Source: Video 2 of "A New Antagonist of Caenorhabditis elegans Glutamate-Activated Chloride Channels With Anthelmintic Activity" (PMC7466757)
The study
The authors test how a synthetic tricyclic compound, doxepinone, affects the behaviour of the nematode Caenorhabditis elegans and look for its receptor targets among Cys-loop receptors. Ivermectin, a widely used antiparasitic drug that acts on glutamate-gated chloride channels, is used for comparison.

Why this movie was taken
It documents the state of wild-type (N2) young adult hermaphrodites on an agar plate containing 300 µM ivermectin; the text describes about 60 min of exposure for this observation. In these assays worms are prodded on the body with an eyebrow hair, avoiding the tips of head and tail. Single-panel, greyscale transmitted-light view from a digital camera; no fluorescent marker. No clock or scale bar is printed, and frame interval and playback speed are not stated. Untreated adults in this study are about 1.16 mm long.

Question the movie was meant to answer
What posture and spontaneous movement do worms show on ivermectin, and what, if anything, do they do when touched?

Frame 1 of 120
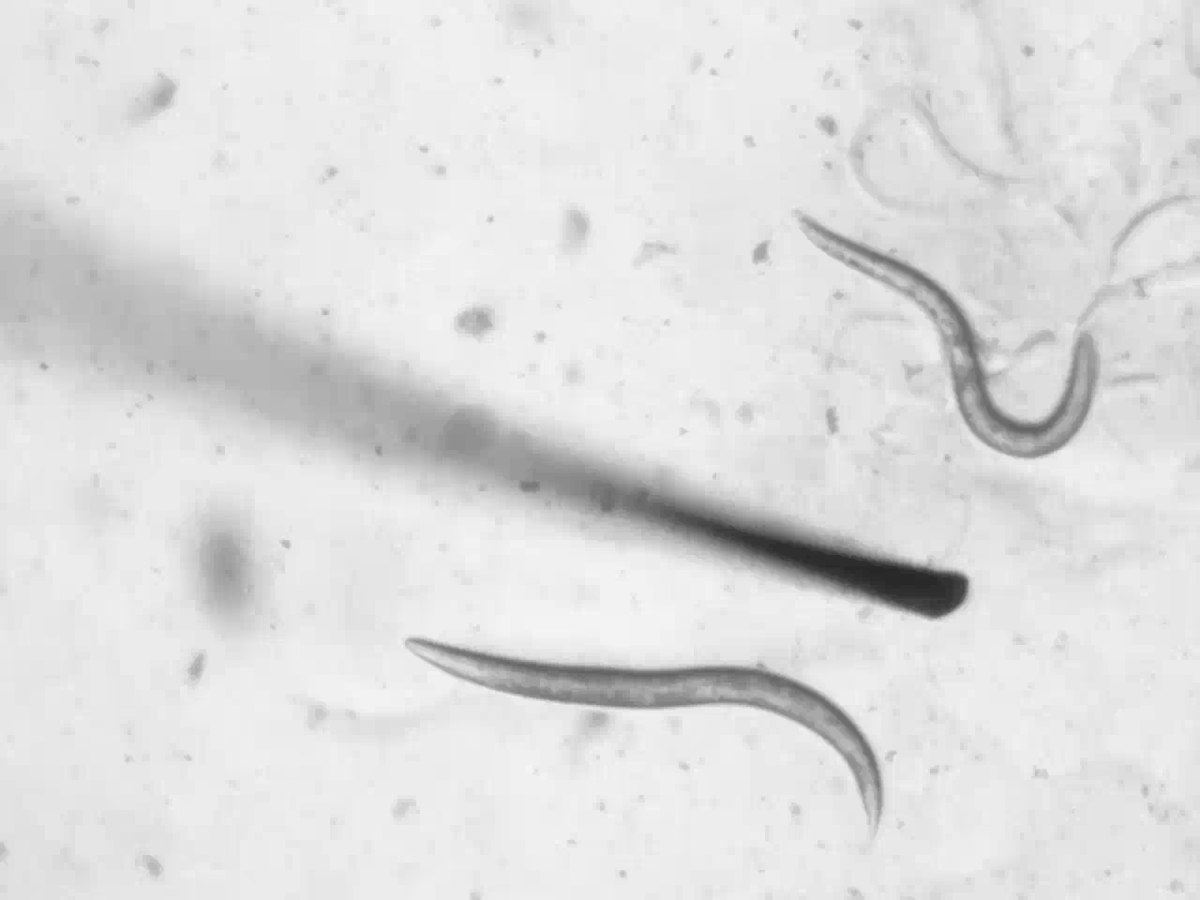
Two young adult hermaphrodites lie on ivermectin agar, and a single frame cannot tell whether they are paralysed or only paused. Normally, cholinergic motor neurons contract body-wall muscle on one side while GABAergic neurons relax the opposite side, and bends travelling along the body drive crawling. Gentle body touch excites the touch receptor neurons through MEC-4 channels. Anterior touch (ALM, AVM) drives reversal and posterior touch (PLM) drives forward escape, both through command interneurons.

From other work, ivermectin holds open glutamate-gated chloride channels (AVR-14, AVR-15, GLC-1) on neurons and pharyngeal muscle, and the chloride conductance silences these cells. The result need not be a limp, unresponsive worm: after 2 h on agar with this same dose, adults were reported stationary but still responsive to prodding (PMC3990606). Prodding here tests whether any route from touch to muscle still works.

The S-shaped worm holds a shallow S, with its probable head at the blunter, clearer end and the other end tapering like a tail; the second worm holds a deeper U-shaped bend. Neither is coiled or obviously shortened, which argues against strong hypercontraction, though crawling worms also pass through such shapes. Curved grooves in the agar near the second worm are probably tracks from earlier crawling. The eyebrow hair lies between the worms, apparently touching neither, so these are pre-touch postures within this clip.

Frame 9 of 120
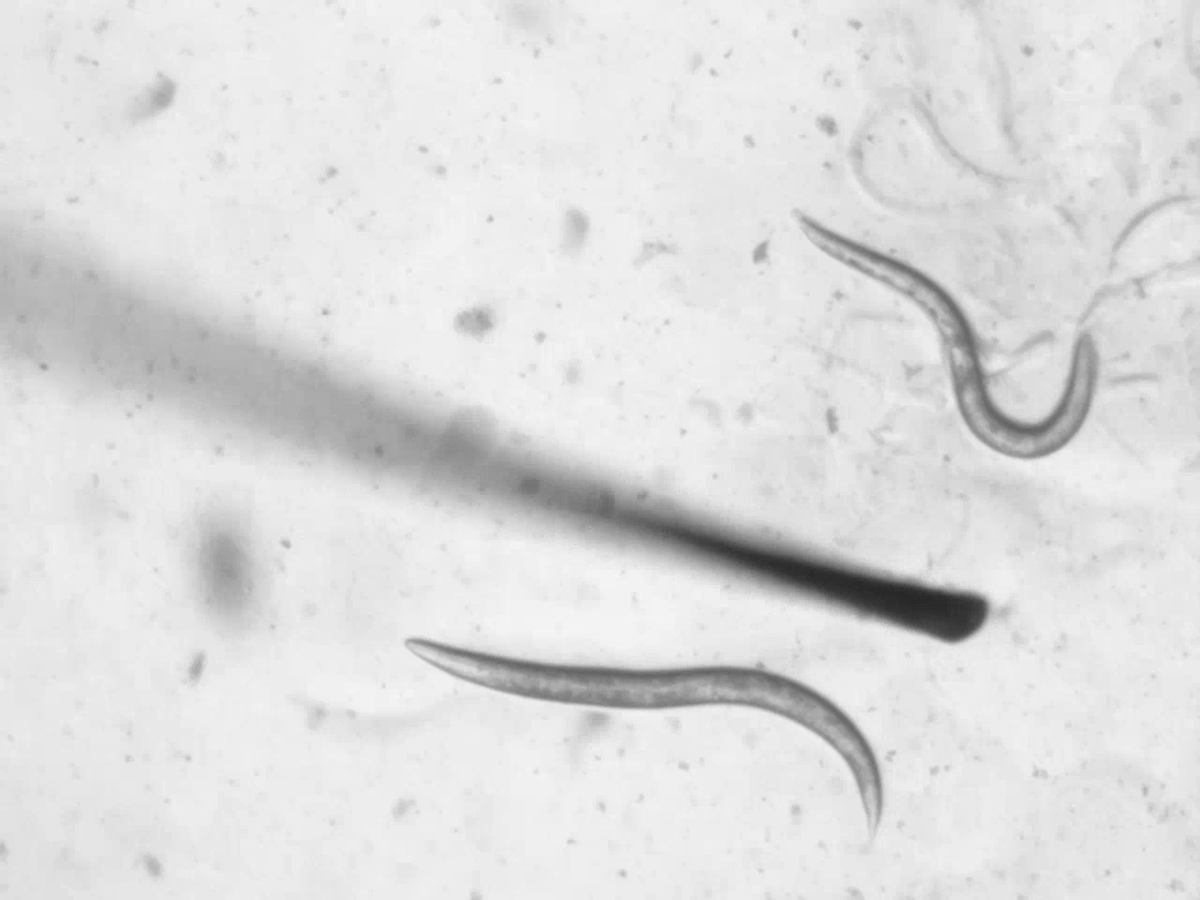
Neither worm generates any visible movement in this interval: no bend travels along either body, and neither probable head nor tail shifts, although the hair moves a little in the gap between them without touching either animal. In an actively crawling worm, bends would move along the body, and the head would usually make small side-to-side foraging movements even during a pause. The absence of both fits silenced motor circuits, but the interval is short and untimed, so a quiet pause is not yet excluded.

The fixed curves do not require muscle tension. A thin water film presses a worm onto agar, so a limp body probably keeps the shape of its last bend; the S and U postures could therefore be leftovers from crawling before the drug took hold. Stillness alone cannot show whether the touch receptor neurons, the interneurons or the motor output has failed; the touch test is still to come.

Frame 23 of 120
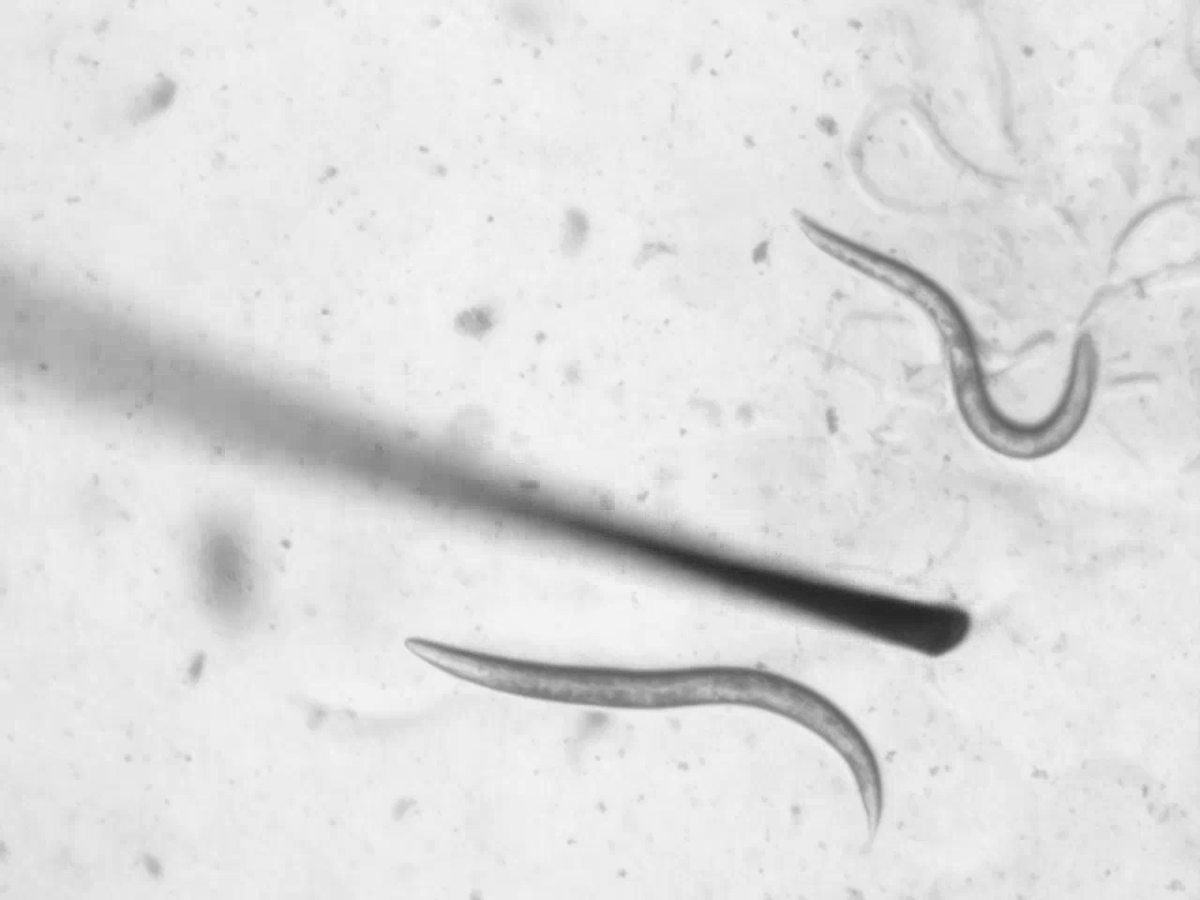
Both worms stay motionless: the S-shaped and U-shaped bodies keep the same curves, and neither end of either animal sweeps or withdraws. The hair has started to shift toward the S-shaped worm, but a clear gap remains, so its touch receptor neurons have probably not yet been stimulated and the lack of escape says nothing about touch sensing.

The longer stillness makes an ordinary pause less likely, because a pausing worm usually resumes head movements or crawling, though the untimed clip cannot rule it out. Maintained ivermectin-gated chloride conductance is a likely cause: in other work the drug opens these channels very slowly reversibly, so excitatory input would be shunted continuously rather than in brief bouts. Whether pharyngeal pumping, another ivermectin-sensitive output, has also stopped cannot be judged at this magnification.

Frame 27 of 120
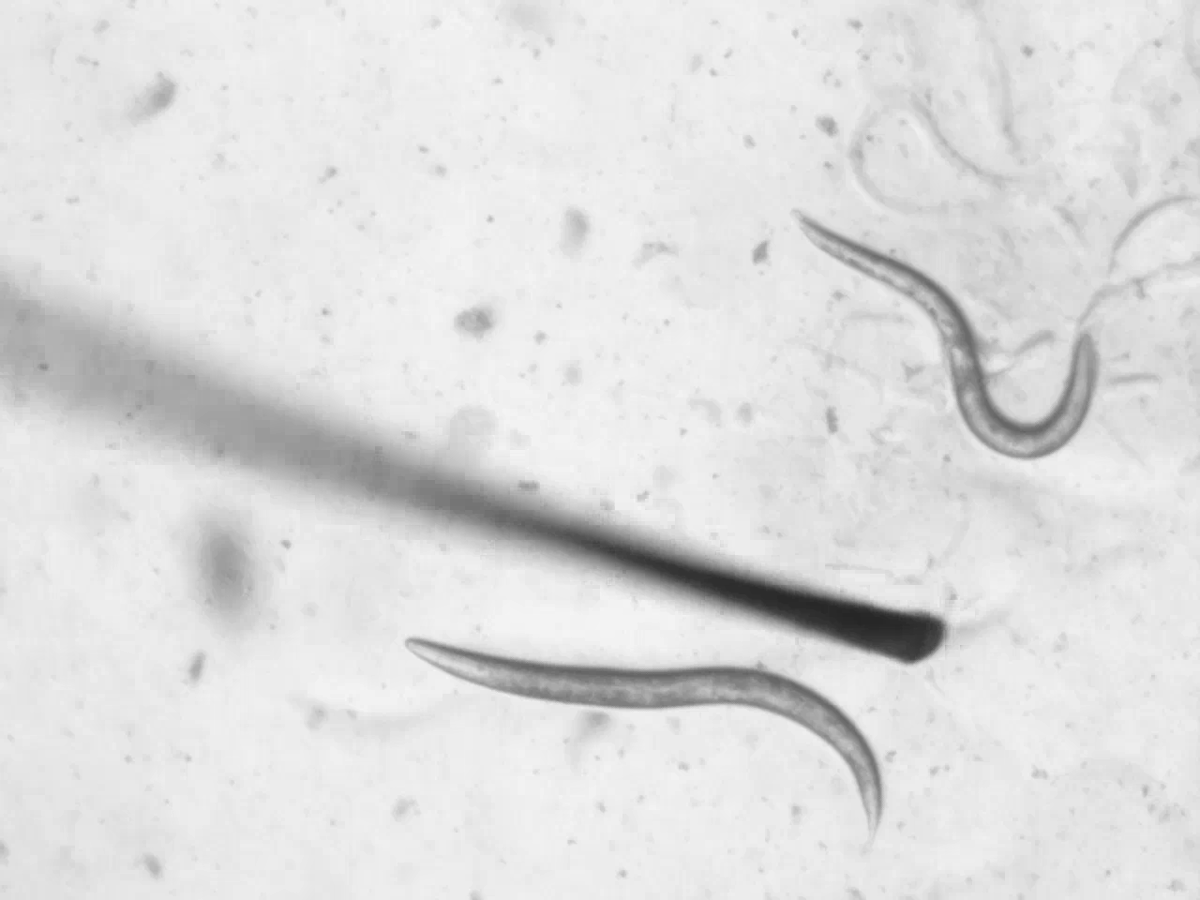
Neither worm produces any motor output over this short interval: the S-shaped and U-shaped bodies hold the same curves, and no end sweeps or withdraws, even as the hair tip draws back and closer to the rear half of the S-shaped worm. A gap still separates hair and cuticle, so this remains spontaneous stillness and not a failed touch response.

If the tapered end is the tail, the hair is nearing the region served by the PLM touch neurons, whose excitation normally drives forward escape through the AVB and PVC command interneurons. In other work the same touch neurons also detect vibration of the agar, so a sliding hair could stimulate them weakly without contact. The tip looks close to the agar plane, but whether it drags on the surface is unclear, so the lack of a reaction is at most weak evidence for a silenced circuit.

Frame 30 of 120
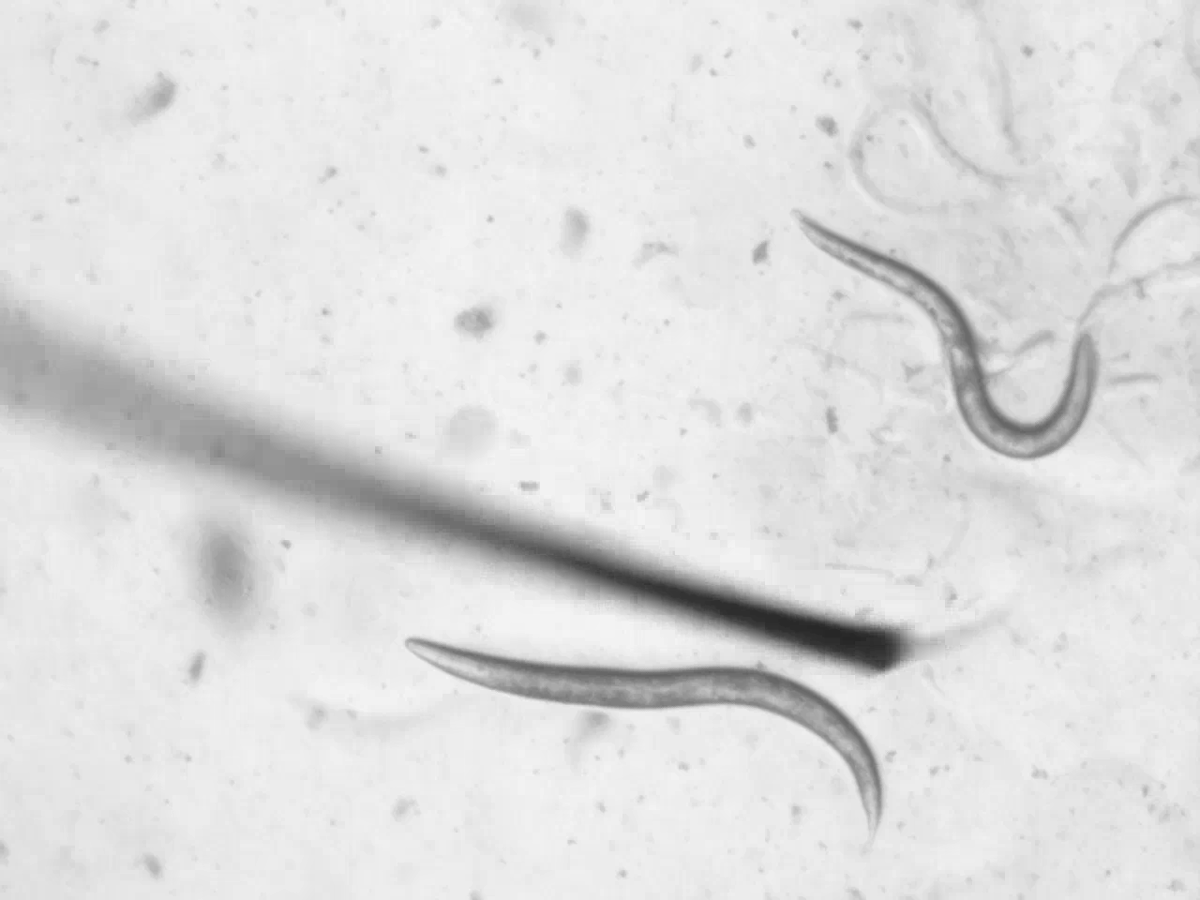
Both worms remain motionless as the hair jumps back along the S-shaped worm, between one sampled frame and the next. Neither body changes its curve, and neither end sweeps or withdraws. Hair and cuticle still do not visibly meet, so direct touch remains untested.

A faint, stationary line now lies uncovered where the hair tip had been. It is probably a groove in the agar, which makes it somewhat likelier that the tip was pressing on the surface, although the softer tip could mean that it is moving or lifting. If the agar was disturbed, the touch receptor neurons may have received a weak vibration that produced no escape. Weak agar vibration can also fail to move an untreated worm, so this adds little. In other work, AVR-14 is reported in mechanosensory neurons as well as ventral cord neurons, so ivermectin could weaken both sensing and motor output, and this stillness cannot separate the two.

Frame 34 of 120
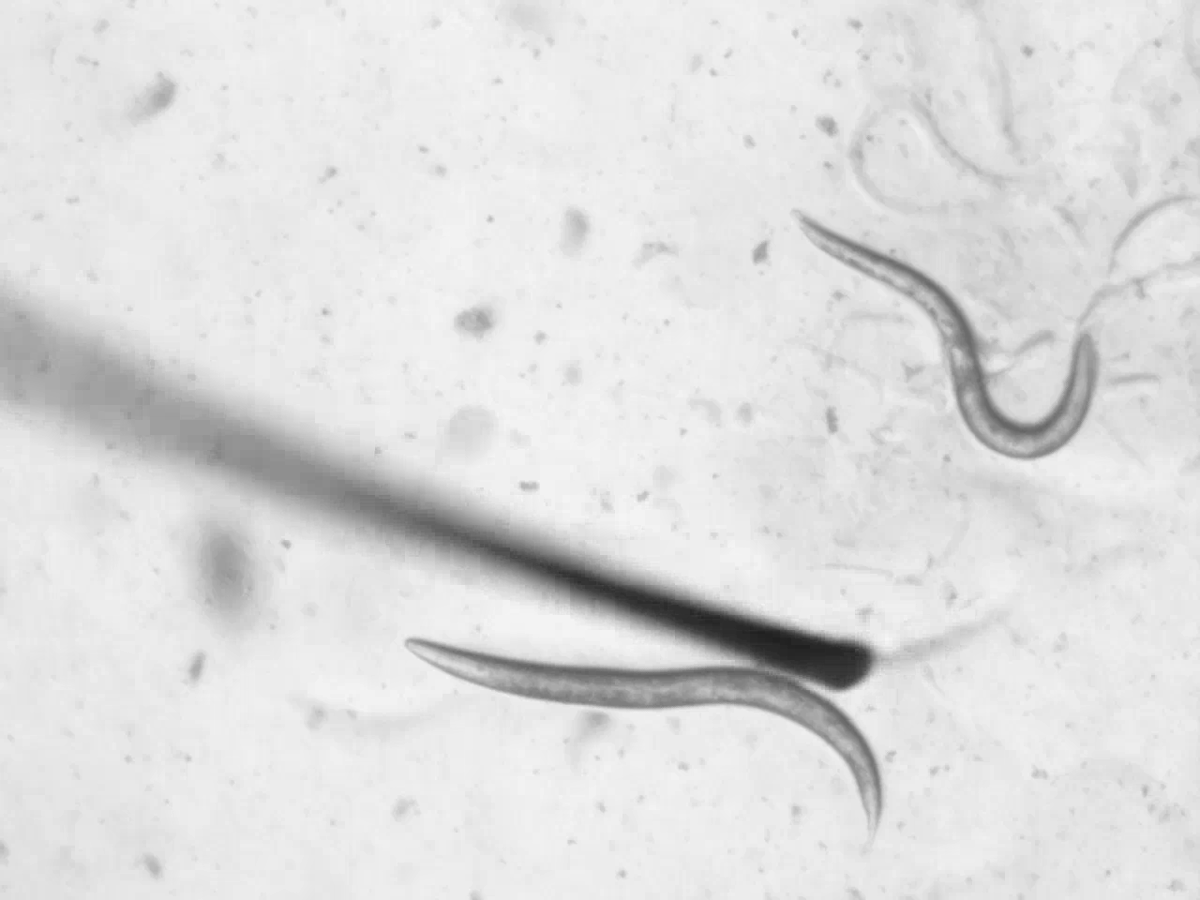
The S-shaped worm may now be receiving its first touch: the hair swings in until its edge meets or overlaps the outer side of the bend behind midbody. The worm gives no response so far; its bend neither deepens nor travels, and neither end moves. The second worm, untouched, is equally still.

If the tapered end is the tail, this site lies in the PLM field, where an effective touch should drive forward escape. The hair tip has sharpened, so it is probably near the worm's focal plane, but the body is neither visibly dented nor pushed aside, and overlap in projection could pass for contact. In other work, MEC-4 channels open when the cuticle is indented and again when it is released, so a grazing hair might barely excite these neurons. With contact at most just begun and the frame interval unknown, this is not yet a failed touch response.

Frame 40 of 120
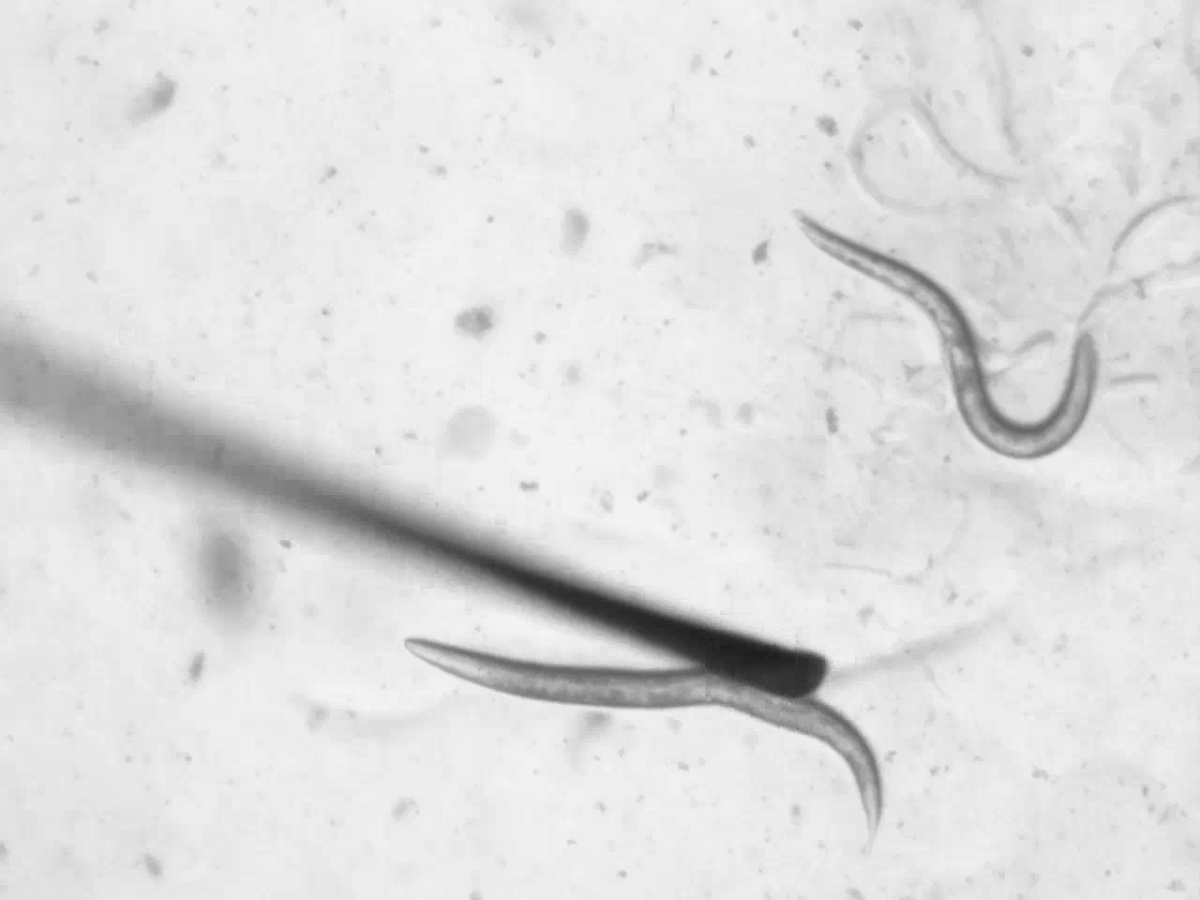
The S-shaped worm is now clearly being touched, yet it makes no escape movement. As the hair presses in and slides slightly forward along the body behind midbody, the arch there flattens and the far body wall bulges away from the hair, so this is real contact and not just overlap. Both ends stay in place and no bend travels from the site, so the shape change is probably passive: the flexible, pressurised body gives way locally while the water film holds the rest to the agar.

If the tapered end is the tail, this push should strain the PLM neurites and open MEC-4 channels, and untreated worms usually accelerate forward within about a second. The missing response fits ivermectin-gated chloride conductance blocking the route from touch to movement, but not where it fails: touch neurons, interneurons or motor output. With the hair still pressing and the frame interval unknown, a delayed response remains possible. The untouched worm is also still.

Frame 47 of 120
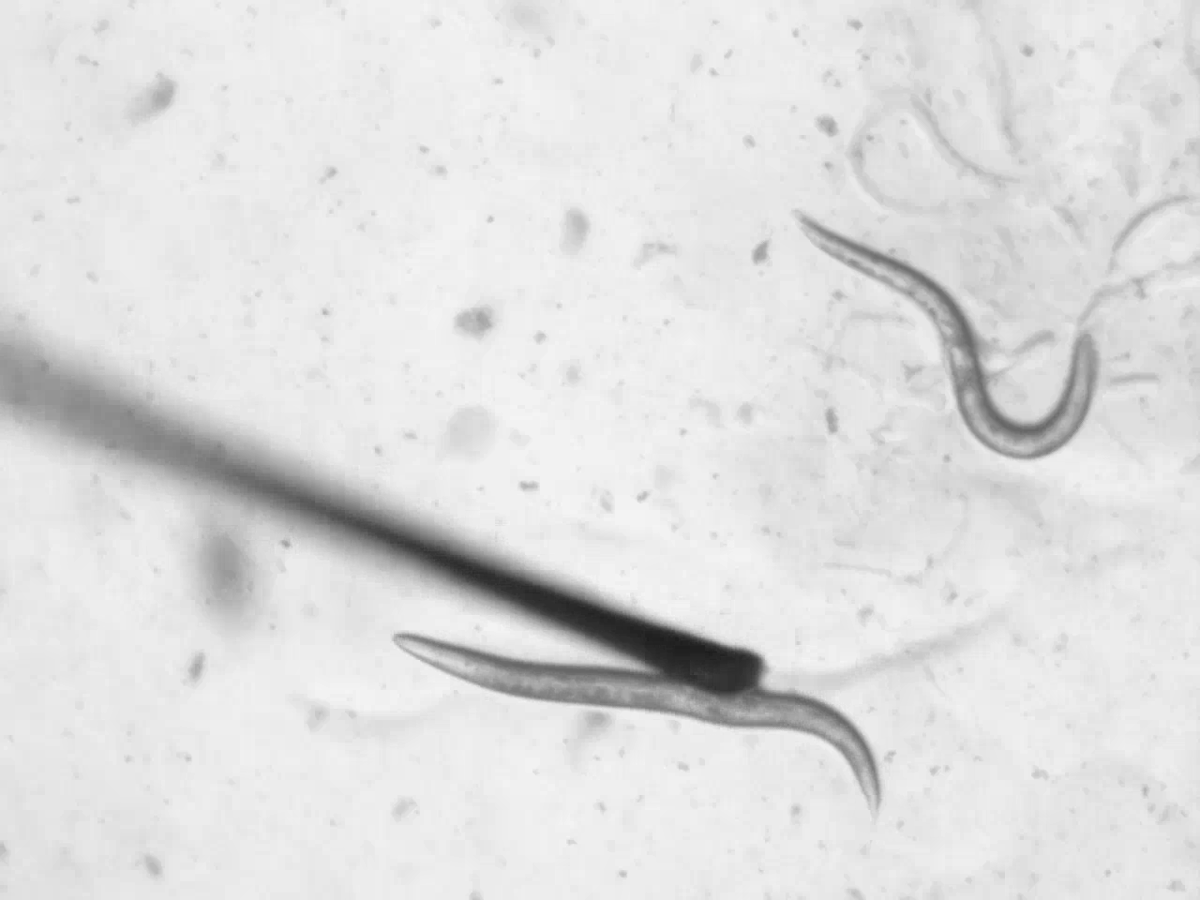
The S-shaped worm is probably being dragged, not escaping. As the hair presses on its body and pulls back toward the probable head, the tail slides forward along its own curve by roughly 3% of body length and the head advances by roughly 2%. This is the direction a PLM-driven escape would take, but the hair moves several times farther than the worm, the larger shift comes with the larger pull, and the kink and the bulge of the far body wall travel headward with the contact point. No independent bend spreads along the body.

The larger tail shift fits a rear body pulled from the contact site while water-film drag resists motion of the front. A weak forward thrust hidden within the drag cannot be excluded, because the hair never rests between the few distinct pictures here.

The sliding contact should repeatedly strain touch-neuron endings, so the lack of a travelling bend shows that touch has not started coordinated escape so far. It does not show whether muscle is still excitable. The untouched worm stays still.

